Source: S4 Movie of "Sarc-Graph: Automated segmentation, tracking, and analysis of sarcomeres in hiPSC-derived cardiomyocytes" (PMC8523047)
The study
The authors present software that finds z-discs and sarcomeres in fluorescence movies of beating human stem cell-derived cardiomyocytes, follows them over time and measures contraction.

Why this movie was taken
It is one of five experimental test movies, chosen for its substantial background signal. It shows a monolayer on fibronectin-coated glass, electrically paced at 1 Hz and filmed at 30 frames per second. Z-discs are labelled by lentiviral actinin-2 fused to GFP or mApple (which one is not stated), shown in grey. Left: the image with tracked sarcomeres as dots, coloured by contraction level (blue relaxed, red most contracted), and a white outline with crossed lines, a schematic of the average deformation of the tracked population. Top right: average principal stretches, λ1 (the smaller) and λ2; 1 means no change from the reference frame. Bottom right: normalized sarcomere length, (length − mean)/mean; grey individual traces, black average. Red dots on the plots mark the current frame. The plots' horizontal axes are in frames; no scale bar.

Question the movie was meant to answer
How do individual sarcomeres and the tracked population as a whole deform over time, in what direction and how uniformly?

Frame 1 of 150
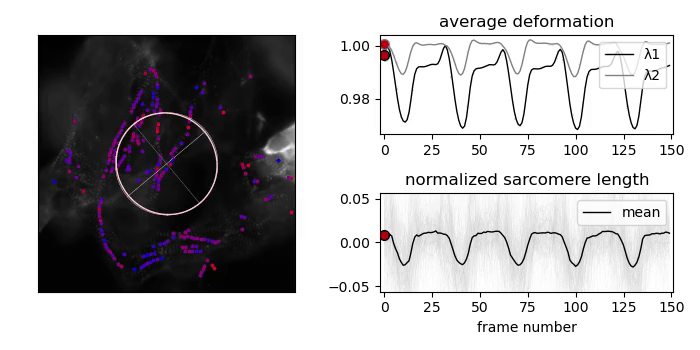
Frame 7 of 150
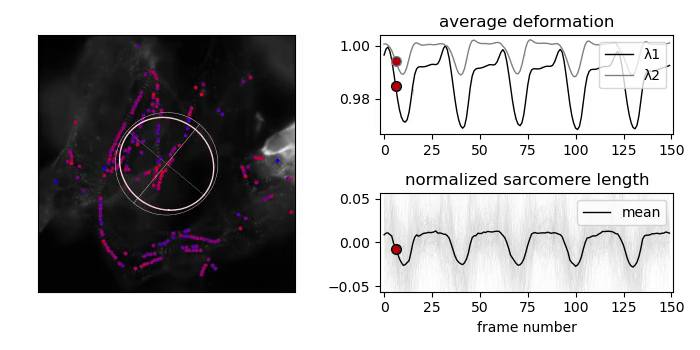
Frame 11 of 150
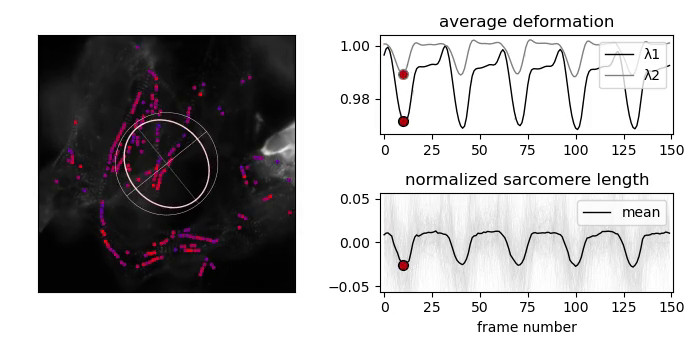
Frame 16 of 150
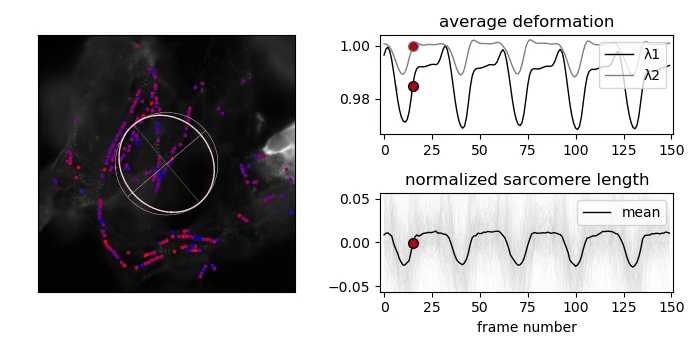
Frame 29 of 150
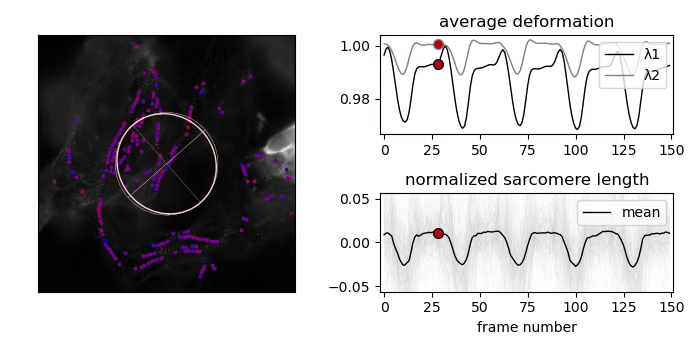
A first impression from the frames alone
The same early sarcomeres stretch the same partners at the onset of all five beats. Seen in frames: around frames 1-5, 30-35, 61-64, 90-94 and 120-124 a fixed set of sarcomeres shortens while a fixed set lengthens past rest, for about 0.1 s, and mean length barely changes. The short upper run is later pulled out again when its neighbours shorten (frames 124-127). Established: series-coupled sarcomeres of unequal force or timing stretch one another. Inference: because the roles repeat by site, lasting local differences in calcium release, strength, load or junctional coupling are more likely than random competition. Excitation normally crosses a few cells in milliseconds, so conduction delay alone is a weak explanation.

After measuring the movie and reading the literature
Same heart-cell regions get stretched every beat
In one paced sheet of human heart cells on glass, the same places shorten early and the same other places are pulled 2-9% beyond rest for about a tenth of a second at the start of all five beats, before shortening themselves.

Each of the five beats in this one movie opens with a brief exchange of length. Before mean length changes, 21 of 78 sites always shorten and 17 always lengthen, where shuffling gives about two and one; 40 have no fixed role. Onset strain correlates at 0.86-0.92 between beats, against 0.10-0.45 in diastole. Sites classed from two beats keep their sign in the other three almost without exception. The named places are right. Stretch ranges from 1.6 to 9.2% and reaches 5% in nine of 17 sites.

The dots did not create this. Unlabelled grey texture repeats its motion at 0.88-0.94, agrees in sign at 32 of 38 sites, and shows the lower bundle's ends parting by about 4% at each onset in four of four beats. Six sites disagree, and the agreement weakens later in the beat.

The cause is untested: there is no calcium, voltage, force, cell outline or second focal plane. The best reading is a regional head start. Early sites begin shortening about four frames (0.13 s) before stretched ones, while tissue moves toward the upper right and bright-cell side. Stretched sites then shorten as deeply, 5.9 against 5.8%, so simple weakness is second best, though three of 17 are shallow. One result limits this: stretched sites are no later than the 40 unclassified sites. The early group is the unusual one, and lateness alone does not decide who is stretched. Nor does the stretch generally come back: 17 of 21 early sites stay shortened at k +2..5, and the short upper run is an exception.

The first reader's interpretation therefore holds in part. Lasting local differences fit far better than random competition. Which unit pulls which is not shown; the lower bundle's left end is drawn toward an untracked edge. Poor coupling, separate capture by the pacing field and earlier calcium release remain open.

Elsewhere the pattern is clear but weaker in E5, suggestive in E1 and E3 (few beats or sites), and absent at onset in E2.

Fig 8 plots the ingredients without comment; text and the supplements read do not describe them. The kind is known: PMC9299844 reports locally multiphasic contraction, constant from beat to beat, in the same preparation, and models neighbours stretching one another. PMC13574337 finds largely stochastic competition in single cells. What is added is sarcomere-scale, site-fixed stretch at onset in units that later shorten normally. Decisive tests: calcium with z-discs, reversed pacing, and a soft gel.

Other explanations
(a) Fixed strength differences (weak stretched by strong), 20% as main cause. For: roles fixed. Against: equal depth, 5.9 against 5.8%; not excluded for 3 of 17 shallow sites, nor by depth alone, since force was not measured.
(b) Random sarcomere competition, <3% as cause of this pattern. Against: r = 0.86-0.92, held-out sign kept in 65 of 66 long and 86 of 93 short tests, serial 0.74 against mutual 0.29 correlation. For: 40 of 78 sites have no fixed role.
(c) Tracking, smoothing or colour artefact, <5%. Against: grey flow agrees. For: 6 of 38 sites disagree in sign; Gaussian-process smoothing may blur exact timing.
(d) Tilt or out-of-plane motion, about 5%; not testable with one focal plane. Rigid in-plane drift cannot part the bundle's ends.
(e) Origin of the head start: slow conduction, separate capture by the pacing field, or earlier calcium release cannot be told apart. Normal conduction is an unlikely sole cause (tens of um in 0.1 s is under 1 mm/s; inference).

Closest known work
PMC9299844, nearest (opened by passages): hiPSC-CM monolayers on glass or plastic show locally varied multiphasic contraction, with a complex profile 'constant from beat to beat' despite uniform action potentials; start times vary locally; in their model high-calcium cells shorten and stretch low-calcium neighbours. Same: preparation, rigid surface, mechanism class, repeat. Left as new: sarcomere-scale strain at onset, fixed by site, in units that shorten as deeply as the early ones.
PMC13574337 (opened by passages): single patterned hiPSC-CMs; sarcomere tug-of-war, largely stochastic on stiff gels but spanning static to stochastic; marked popping at end of contraction. Differs: single cells, single myofibrils.
PMC8523047: source. PMC7511828 and PMC8886216 (monolayer motion): seen in search, not opened. Pre-stretch of late wall regions in dyssynchronous hearts: established knowledge, no paper opened.

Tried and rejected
First crop covered about 70% of the panel (49 sites, onset r 0.82-0.88); replaced by the full panel. Reading the mean from plot dots failed. Dot-centre tracking kept only 33 tracks with near-pixel jumps, beat r 0.65-0.76; grey flow replaced it. Grey 'shortening' in the bottom-left corner and dark cell centre not used: low texture or overlay. Grey-dot agreement weakens later in the beat, to r = 0.22-0.25, not significant outside the circle at k 0 and +5, so it supports onset only. Earlier claims withdrawn after a check: 5-9% stretch as typical (true of 9 of 17 sites); general re-stretching of early sites (2 of 21); stretched sites as a specially late group (same as the other 40). Percentages carry the calibration's error. Sites are pixel positions, smoothed over about one sarcomere.

